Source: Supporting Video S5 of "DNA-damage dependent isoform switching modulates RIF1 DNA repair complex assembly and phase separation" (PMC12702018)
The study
The authors compare two splice isoforms of the genome-maintenance protein RIF1, Long (L) and Short (S). They differ by a 26-amino-acid Ser/Lys-rich cassette, encoded by exon 32, in the C-terminal domain (CTD). Part of the work examines the behaviour of the isolated CTD in living cells.

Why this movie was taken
It is a fluorescence recovery after photobleaching (FRAP) recording of the L version of the CTD; a companion movie shows the S version. Human U-2 OS cells were transiently transfected with GFP-RIF1 CTD-L and imaged live by confocal microscopy about 24 h later. Green is GFP-RIF1 CTD-L; the round green nuclear assemblies are called anisosomes by the authors. Single panel. The red arrow marks the anisosome targeted with a 488 nm laser for about 1 s. The methods give recovery images every 5 s for 3 min after bleaching; no clock is printed and many file frames are repeats. Scale bar 10 µm.

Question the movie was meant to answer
What happens to the fluorescence and shape of the targeted anisosome after bleaching, and over what time?

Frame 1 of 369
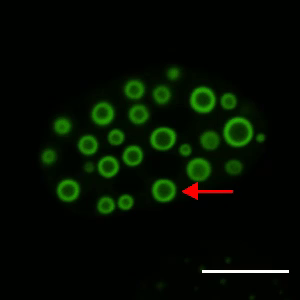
The RIF1 C-terminal domain, overexpressed here as GFP-CTD-L, has condensed inside a U-2 OS nucleus into more than twenty separate round bodies, leaving very little protein in the nucleoplasm between them. Full-length RIF1 is known to help control replication timing and DNA break repair, and its CTD binds DNA and partner proteins. These bodies therefore show what the isolated domain can do, not necessarily what endogenous RIF1 does.

Most larger anisosomes concentrate CTD-L in a shell around a protein-poor core, so each appears as a ring in optical section. Small or evenly filled ones may have the same structure, with the core unresolved or the section grazing the shell. Their smooth, near-circular outlines suggest surface tension, as in a liquid-like condensate, but shape alone cannot show that molecules move. In TDP-43 anisosomes, chaperones of the HSP70 family fill the core; what fills it here is not visible.

Bleaching will test that mobility. Refilling from the dilute nucleoplasm would mean exchange across the boundary, whereas a lasting dark shell would mean CTD-L is held in place. The targeted anisosome, almost 3 µm across, is still intact and as bright as comparable neighbours, so this is the pre-bleach state.

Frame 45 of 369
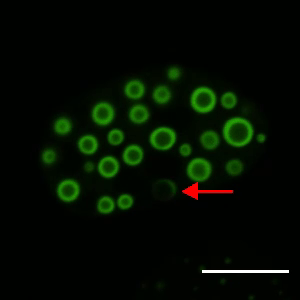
The laser has now destroyed the GFP fluorescence of most CTD-L in the targeted anisosome, but the protein itself probably remains in place. A very faint ring still traces about the same outline and diameter, so the body has not visibly burst, shrunk or dissolved. The loss is abrupt, after a stable pre-bleach period in which the anisosomes neither fused nor changed size.

CTD-L on the shell's side facing the arrow keeps more signal, as a dim crescent. Most likely the bleaching spot missed that edge slightly; early refilling from one side is less likely but cannot be excluded from one post-bleach image. The crescent is a useful internal test: if CTD-L diffuses within the shell, it should even out around the ring, whereas entry from the nucleoplasm should brighten the whole circumference.

Neighbouring anisosomes keep their brightness, so the bleach was local and they still hold plenty of fluorescent CTD-L that could supply recovery through the nucleoplasm.

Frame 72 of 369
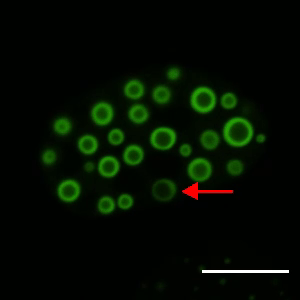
CTD-L is mobile in these anisosomes: fluorescent molecules are returning to the bleached shell, which in about 15 s has gone from roughly a tenth to a third of its original signal and now forms a continuous dim ring at unchanged diameter. Unbleached anisosomes are probably the donors, through the nucleoplasm. The two nearest, just under 5 µm away, dimmed gradually by about 10% over the same 15 s, while most of those beyond 7 µm lost 3% or less. Stray laser light would have dimmed them at once.

The crescent has not blended into the ring. CTD-L on the side facing the arrow is still nearly twice as bright as on the far side, and both sides gained similar amounts. Entry around the whole circumference explains that even gain. Diffusion along the shell, which must cover about 4 µm to reach the far side, is apparently too slow to level the difference in this time, although less-bleached shell above or below the section could keep feeding the near side.

The returning protein rebuilds the shell and leaves the core poor in CTD-L, without contact or fusion with another anisosome. So far, the layered architecture persists while its molecules move.

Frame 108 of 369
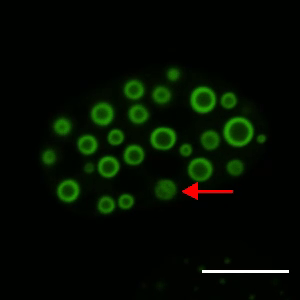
The targeted anisosome has lost its layered structure abruptly. For the first 25 s after the bleach its shell stayed closed and about 2.8 µm wide, while CTD-L on the arrow-facing side, still about twice as bright as the far side, thickened and pushed the protein-poor core off centre. Then, within one imaging step of about 5 s, the body contracted to about 2.5 µm and CTD-L filled the half facing the arrow. In the next step the pocket left against the opposite edge filled too, leaving a nearly even droplet.

The boundary drew in on the side opposite the arrow, where the wall held least CTD-L, while the arrow-facing edge stayed put. Probably that thin wall gave way, the core's contents escaped and surface tension closed the remaining liquid, although no gap is resolved. A tilt or shift out of the section could look similar, but the neighbours keep their rings, ruling out a general focus change. Because only the bleached body changed, laser damage may have triggered the collapse.

The collapse also reduced the difference between bright and dim sides that the intact shell had kept, as expected if CTD-L flows. The body now holds about half its original signal in this section, partly because compaction concentrates CTD-L, and is still dimmer than neighbouring shells.

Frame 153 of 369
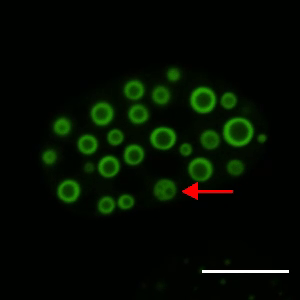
The targeted anisosome is starting to rebuild its protein-poor interior. Over about 25 s, the nearly even CTD-L droplet became mottled, opened a distinct pocket on the side facing the arrow, then held several small pockets. Now a larger pocket near the arrow and a smaller one opposite stand out. Fewer, larger pockets suggest coarsening by merging or ripening, although I cannot see a fusion directly and some may have left the optical section.

The droplet has widened slightly, from about 2.5 to 2.7 µm, and brightened modestly, still below the neighbouring shells. Probably CTD-L is demixing again from a core-forming component that either stayed dispersed in the droplet or is re-entering from the nucleoplasm. The slight swelling fits re-entry but does not prove it.

The collapse I attributed to laser damage and core escape was therefore not a permanent loss of the ability to form layers. Neighbours keep their single cores, so this remodelling is confined to the bleached body.

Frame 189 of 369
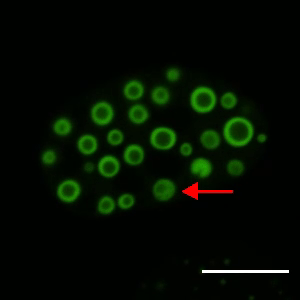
A second anisosome, the unbleached neighbour closest to the arrow, has suddenly collapsed: its CTD-L shell filled the core and became a bright, compact droplet within a single imaging step, about 5 s. Its diameter fell from about 2.8 to 2.3 µm, losing roughly half the volume if it is spherical, while its total signal barely changed, so CTD-L was kept as core material left. A dark notch, open to the edge facing the bleached body, is probably the breach. The shell had become thinnest on that side beforehand, so the weakest wall seems to have failed.

This supports core escape for the targeted body too, but weakens my claim that laser damage is needed. Shells may sometimes rupture spontaneously, although stray bleaching light or repeated imaging could still contribute.

In the targeted body, the large pocket near the arrow reached the boundary and was lost within a step, while a new pocket opened on the opposite side and has lasted about 10 s. The first pocket probably vented or left the section; the second may be the start of a new core. The droplet remains dim.

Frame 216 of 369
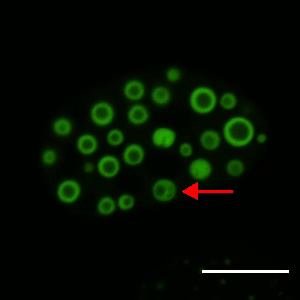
A third anisosome, the oval one across the dark nucleoplasm from the target, has now collapsed. Its CTD-L shell was intact in the image before, then filled the core within one step, about 5 s. It contracted from roughly 3.0 × 2.6 to 2.6 × 2.2 µm and its CTD-L became denser and brighter, as expected if core contents escape while CTD-L is retained. A faint dark seam reaching the edge that faces the target is probably the closing breach, and it lies where the shell was thinnest. The second body's notch sealed in one step, leaving a round droplet, which fits liquid-like flow.

This repetition makes chance rupture or accumulated imaging stress more plausible. Proximity to the bleach is not sufficient, because some anisosomes nearer the target keep their cores, as do the largest.

In the targeted body, the protein-poor pocket opposite the arrow has lasted and enlarged over about 15 s into a distinct off-centre core, with smaller pockets beside it. CTD-L is therefore demixing from core material again, though the shell remains uneven and dimmer than unbleached ones.

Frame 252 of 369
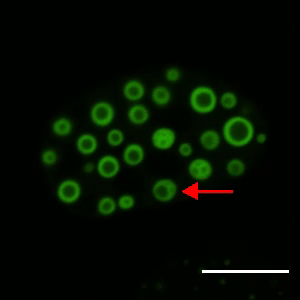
Collapsed anisosomes are rebuilding cores, and this does not require bleaching. In the targeted body, the core opposite the arrow has kept enlarging for about 20 s. A fainter pocket on the arrow side, separated from it by a CTD-L bridge, faded against the outer boundary in one step while the body narrowed slightly and the bridge remained. That fits a small vent to the nucleoplasm better than a merger, although the pocket could have drifted out of section. The shell remains thicker toward the arrow and dimmer than its neighbours.

The unbleached neighbour nearest the arrow is following the same path: a small pocket opened in its even droplet, and now two lie side by side. The third collapsed body has closed its seam and shows faint first pockets. Dispersed core material is therefore probably demixing from CTD-L, or re-entering from the nucleoplasm, then coalescing.

A fourth anisosome, a small unbleached one on the far side of the target, collapsed just one image after the third. It lost its core within one step of about 5 s, contracted from about 1.8 to 1.6 µm and brightened. A faint core is already returning. Layering thus looks like a dynamic state of repeated collapse and rebuilding, though imaging stress could still promote rupture.

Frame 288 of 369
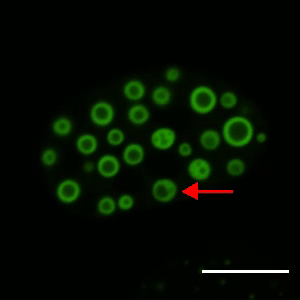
The collapsed anisosomes keep rebuilding at different rates, and no further shell has clearly collapsed in this interval of about 20 s. In the targeted body, the off-centre core has persisted and its section has grown by about a quarter, so it is the most stable core since the collapse. CTD-L still lies thicker toward the arrow, with a faint second pocket inside it, and the ring has brightened little and remains dimmer than unbleached shells, so recovery is incomplete.

The third collapsed body gives the clearest sign of coalescence so far. Faint mottling cleared into two pockets on opposite sides of its centre, and these have now joined into one elongated pocket, with a smaller one beside it. Scattered core material therefore merges as one liquid inside another.

The unbleached neighbour nearest the arrow took a less direct path: one of its paired pockets spread to the boundary and vanished in a step, while the other became smaller but darker. The lost pocket probably vented, although ripening or a move out of section is possible.

The small fourth body again has a clear central core. It probably recovered sooner because core material has less distance to travel. Nearby intact rings barely changed.

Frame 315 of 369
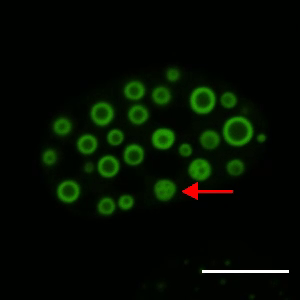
The targeted anisosome has burst and closed again, completing a cycle: collapse, core rebuilding, second collapse. Its CTD-L shell gave way on the thin side, opposite the arrow, leaving a notch that opened from the shrunken core to the nucleoplasm. Rupture took one imaging step, about 5 s. The notch nearly sealed in the next step, and the body rounded up from about 2.8 to 2.6 µm, with faint pockets already returning. This is the clearest evidence here that core contents escape through a breach while surface tension closes the liquid shell. The core I called the most stable was therefore about to fail, probably because it sat against a thin wall.

Meanwhile the third collapsed body merged or ripened its pockets into one central core within about 15 s, restoring a bright ring. The neighbour nearest the arrow still has scattered pockets. About 2.5 min after bleaching, the target remains dimmer than comparable unbleached bodies, so CTD-L exchange is substantial but incomplete.

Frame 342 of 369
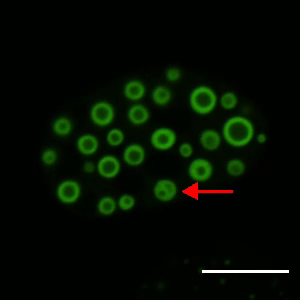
The collapsed anisosomes continue to re-form cores, and the unbleached neighbour nearest the arrow has now finished: within about 15 s its scattered pockets gave way to one elongated off-centre pocket, then a round, central core inside an even CTD-L shell. This took roughly 85 s from its collapse, against about 55 s for the third body, so rebuilding reproducibly ends in one core but not at a fixed pace.

The third body's core has enlarged and the body has widened slightly, from about 2.6 to 2.8 µm on its long axis. Demixing alone would not add volume, so this favours some core material or solvent entering from the nucleoplasm.

The bleached body is repeating its earlier path: fine mottling has coarsened into a round pocket opposite the arrow and a larger, fainter one toward it, separated by a CTD-L bridge. It remains dimmer than these rebuilt neighbours about 2 min 45 s after bleaching, so its slow exchange with outside CTD-L, rather than its lost layering, probably limits recovery.

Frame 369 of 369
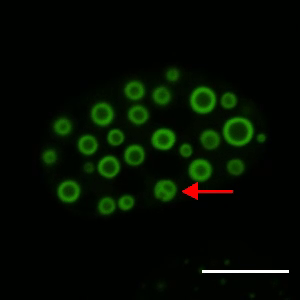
At the end of the movie the bleached anisosome seems to be venting one of its two cores. The pocket opposite the arrow held its place for about 10 s. In the last image its outer CTD-L wall has thinned into a small notch facing the nucleoplasm, while the pocket toward the arrow has become clearer. The body stays about 2.6 µm across, probably because the CTD-L bridge isolates the second pocket, so a breach need not empty everything. With no later image, a pocket drifting to the edge of the section remains possible.

The two rebuilt neighbours keep their layers. The core nearest the arrow has widened and that body has grown slightly, so rebuilding continued after the single core formed.

About 3 min after bleaching, the target has regained about 77% of its original signal in this section, whereas most unbleached bodies still hold 85–98% of theirs. CTD-L is therefore mobile, with slow or partial exchange, and the target stays near-round while its interior repeatedly collapses and reforms. Collapse of unbleached bodies shows that direct bleaching of a body is not required, though imaging stress remains untested.

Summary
Overexpressed GFP-RIF1 CTD-L condenses into round nuclear bodies, mostly with a CTD-L-rich shell around a CTD-L-poor core. Times below assume one image per 5 s after the bleach.

By 15 s the bleached shell had formed a continuous dim ring, so CTD-L is mobile. The two nearest unbleached bodies dimmed gradually by about 10% meanwhile, which suggests that they donate CTD-L through the nucleoplasm. The less-bleached side stayed about twice as bright until 25 s, so mixing along the shell was slow. Between 25 and 35 s the shell collapsed: CTD-L filled the core and the body shrank from about 2.8 to 2.5 µm. Pockets then formed, and one present from about 70 s grew into an off-centre core. That core opened to the nucleoplasm near 140 s and pockets formed again.

Two larger unbleached neighbours collapsed at about 80 and 95 s and a small one at about 100 s, each within one image. The larger two rebuilt single cores within about 85 and 55 s. Breaches opened where the shell was thinnest. Rapid core loss with slower rebuilding suggests that core material escapes, surface tension closes the CTD-L liquid, and CTD-L then demixes again from core material. Most other anisosomes, including the largest, kept their layers, and none visibly fused.

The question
The targeted anisosome kept about a tenth of its signal after bleaching (frame 45), then held about 36% at 15 s (frame 72), 60% at 50 s, 70% at 100 s and 77% at 3 min (frame 369), when most unbleached bodies held 85–98%. Half of this regain had come by about 30 s. Its outline stayed near-round, but its interior did not: the ring became an even droplet by about 35 s (frame 108), rebuilt a core (frames 189–288), breached again (frame 297) and ended with two pockets.

The movie answers the shape question clearly for this body and the recovery question partly. Collapse changes how much CTD-L lies in the section, so one body gives no reliable half-time, mobile fraction or isoform comparison.

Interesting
1. Unbleached shells also collapse and rebuild. Layering may be a dynamic state with occasional rupture. In the companion CTD-S movie, an unbleached body was already turning from a mottled droplet into a ring before the bleach, so I am confident bleaching is not required, but unsure whether imaging stress contributes. Imaging unbleached nuclei at several light doses, with fast z-stacks, would test this.

2. Pockets merge into one core, visibly so in the third body, and the bodies widen again before the next breach. Core material or solvent may enter until thin walls rupture. In DNA droplets, internal vacuoles likewise grow by osmotic pressure and pop on reaching the surface (PMC10275875). Coarsening is well supported; pressure here is a guess. Three-dimensional volume tracking, a labelled candidate such as HSP70, an HSP70 inhibitor and mild osmotic shifts would test it.

3. Two slow steps may set recovery: mixing along the intact shell, where the bright side persisted for 25 s, and exchange with the nucleoplasm, because recovery stayed slow after collapse had largely mixed the body. I am moderately confident; unbleached shell outside the section, loss of total fluorescence or a limited local supply could contribute. Half-body versus whole-body bleaching, and photoactivated CTD-L, would separate these steps.

